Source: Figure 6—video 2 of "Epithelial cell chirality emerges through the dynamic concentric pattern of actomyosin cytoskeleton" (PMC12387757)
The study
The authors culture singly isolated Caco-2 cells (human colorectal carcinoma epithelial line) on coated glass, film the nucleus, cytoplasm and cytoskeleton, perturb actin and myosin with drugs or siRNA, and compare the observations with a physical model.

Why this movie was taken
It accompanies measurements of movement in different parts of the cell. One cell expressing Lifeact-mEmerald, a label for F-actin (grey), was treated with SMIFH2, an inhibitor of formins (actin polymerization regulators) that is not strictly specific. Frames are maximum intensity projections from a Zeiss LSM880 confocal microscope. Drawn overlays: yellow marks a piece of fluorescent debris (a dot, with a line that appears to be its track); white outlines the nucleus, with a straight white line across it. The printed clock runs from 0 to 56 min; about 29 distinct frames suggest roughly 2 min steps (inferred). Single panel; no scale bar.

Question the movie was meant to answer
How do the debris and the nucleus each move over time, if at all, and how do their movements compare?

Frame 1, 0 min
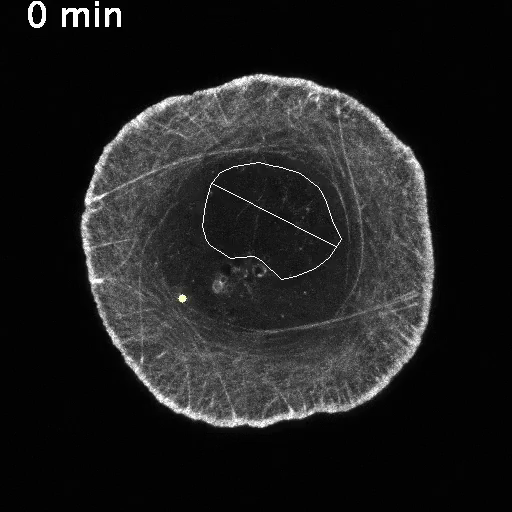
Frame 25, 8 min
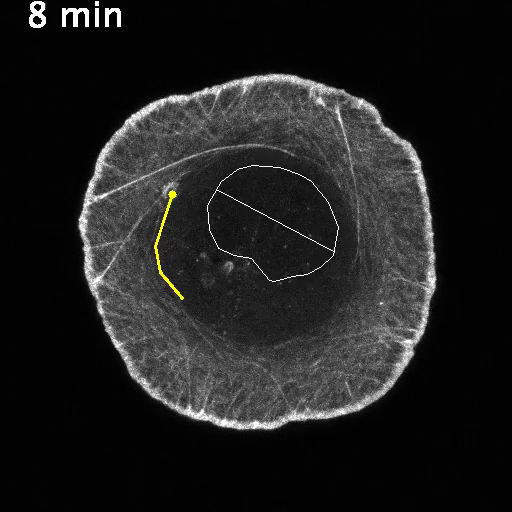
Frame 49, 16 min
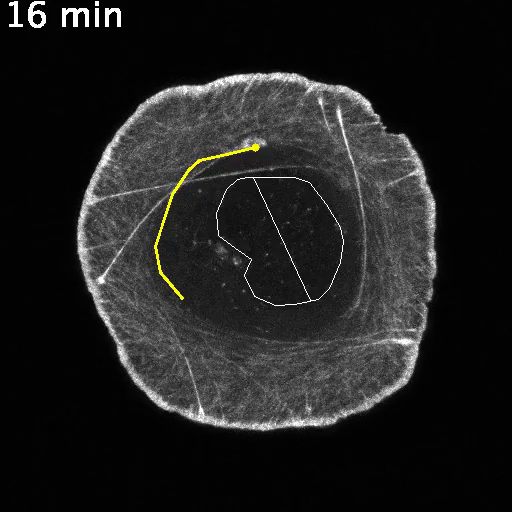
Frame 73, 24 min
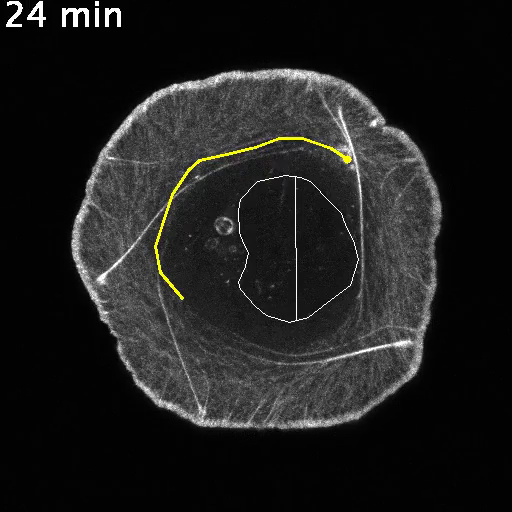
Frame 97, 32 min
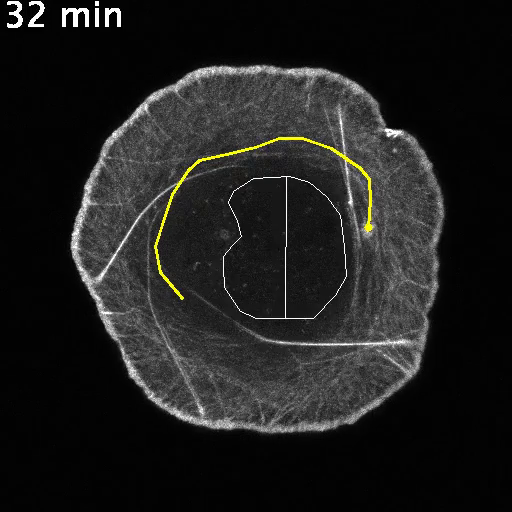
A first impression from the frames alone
The nucleus orbits the cell centre as well as spinning, and spirals inward. The notes treat nuclear shift as incidental. Across the movie the nuclear outline goes from above and slightly right of the cell middle (0 min), to the right (24 min), to lower right (40 min), then to just below the middle (48-56 min). This is a clockwise orbit of roughly half a turn, larger than the spin of about 125 degrees, and the offset from the middle falls to about half (my reading of the outlines). The line across the nucleus measures only spin, so it misses part of the transport. Orbiting and spinning can decouple: from 24 to 40 min the nucleus moves round while turning little. A swirl plus an inward push would explain both, but centring during asymmetric cell spreading could contribute.

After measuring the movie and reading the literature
An off-centre nucleus circles as well as spins
In one filmed cell the off-centre nucleus travelled roughly half a circle around a point near the cell's middle while it spun about 126 degrees, and one of two other cells where this could be measured did much the same; the apparent inward spiral was not established.

The question was whether, in one SMIFH2-treated Caco-2 cell, the nucleus travels round the cell as well as spinning, and whether it spirals inward. Three tests are missing: a DNA label, an independent flow centre, and a non-rotating control. The cause is therefore inferred.

The circling is seen in this cell. The outlined nuclear centroid swings clockwise from above the cell centroid, through its right side, to below it: -73 to +88 degrees in 56 minutes. The cell centroid moves about 8 px and the nucleus about 40 px, so one-sided spreading is not the main cause. With overlays masked out, the Lifeact-dark nucleus follows the same arc. Spin is 126 degrees by the drawn line and about 120 by shape registration, consistent with the paper's 140 degrees per hour.

The inward spiral is not established. Distance from the cell centroid falls from 30 to 12-18 px, and distance from the centre of the actin-poor zone falls too. Yet a circle of fixed radius 22 px, centred 8 px from the cell centroid, fits the path to 3.2 px. That centre was fitted, so it shows only that no spiral is needed. The orbit total is equally centre-dependent: 123 to 216 degrees for a 10 px sideways shift.

The simplest account is that nucleus and organelles turn roughly together about a point near mid-cell. Rigid turning clocked by the measured spin explains 87% of nuclear position variance, against 37% with spin reversed. Against it, residuals exceed tracing noise, the two fitted centres differ by about 14 px, orbit outruns spin between 24 and 48 minutes (110 against 49 degrees), and one null test gives only p = 0.087.

Of two other cells with a measurable nuclear centroid, one repeats it clearly: DIAPH2 siRNA, 210 degrees of circling with 254 of spin. The control does so loosely, about 320 with 590, with reversals; its line midpoint even gave the opposite net sense. In both, spin exceeds orbit and radius does not fall steadily. The second SMIFH2 movie is ambiguous.

The paper reports nuclear angle, circulating cytoplasm and flow profiles, and suggests that the flow turns the nucleus by friction. The parts opened do not plot nuclear position; Fig 5 was not opened. Carrying an off-centre nucleus round would be expected from that mechanism (inference). My searches found no measured nuclear orbit but missed Kumar et al. 2014.

Conclusion: orbit confirmed in this cell, spiral unproven, decoupling centre-dependent; a modest extension of known rotation.

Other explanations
1. Swirl plus inward push (first reader's version), about 20%. For: radius falls by roughly 40-60% about the cell centroid and also about the actin-poor zone. Against: a fixed-radius circle also fits (rms 3.2 px), though its centre is chosen by the fit; DIAPH2 radius rises 14 -> 29 then falls to about 9 px, and control radius fluctuates 5-54 px without a trend.

2. Asymmetric spreading or re-centring as cause of the orbit, under 10%. The cell grows 16%, yet its centroid moves (+5,-7) px against (-9,+39) px for the nucleus. It can add to the radial change. In the control, cell shape clearly affects the offset.

3. Tracing artefact, under 5%: the overlay-masked dark nucleus follows the same arc.

4. Orbit and spin decoupled (slip of the nucleus in a sheared flow), about 20% as a secondary effect on top of any of these. For: 110 deg of orbit vs 49 of spin at 24-48 min. Against: where flow angular speed rises outward (Fig. 6C-D) a freely carried disc should spin at least as fast as it orbits (inference), so extra drag on the nucleus or a wandering pole would be needed; the total depends on the centre chosen; in DIAPH2 and control the spin exceeds the orbit.

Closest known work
Nearest opened paper: PMC12387757 (the source; passages and figures). Same: clockwise nuclear spin, circulating cytoplasm, ring faster than nucleus. Left as new: the measured path of the nuclear centroid in this cell and its relation to spin.

PMC9922260 (opened by keyword). Chiral actin swirling in single cells; on ellipses 'anti-clockwise rotation of the nuclei' sometimes seen. Differs: opposite sense, no centroid orbit in the passages read.

PMC6237597 (opened by keyword). Rotational motion of the nucleus in Caco-2 cells. Differs: no orbit measurement in the passages read.

PMC6432717 (search abstract only): circular actin in confined epithelial cells.

PMC7295813 (search abstract only): actomyosin positioning of nucleus-like clusters in droplets; related to an inward push, no swirl in the abstract.

Kumar et al. 2014, cited by the source, was not returned by my search and is untested; this is the main gap.

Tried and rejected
The first cell mask for fig2-video5 failed (whole frame) and was redone. There the line midpoint circled about 273 deg during 245 deg of spin and then went back by about 76 deg while spin continued; line length changes and two nuclear profiles seem present, so it is not counted for or against. Control line midpoint: net bearing opposite to spin, unreliable at small radius; the dark nucleus was used instead. Latrunculin: no line found, not measured. Vesicle tracking is noisy. PIV of the main movie was not attempted because overlays cover the centre.

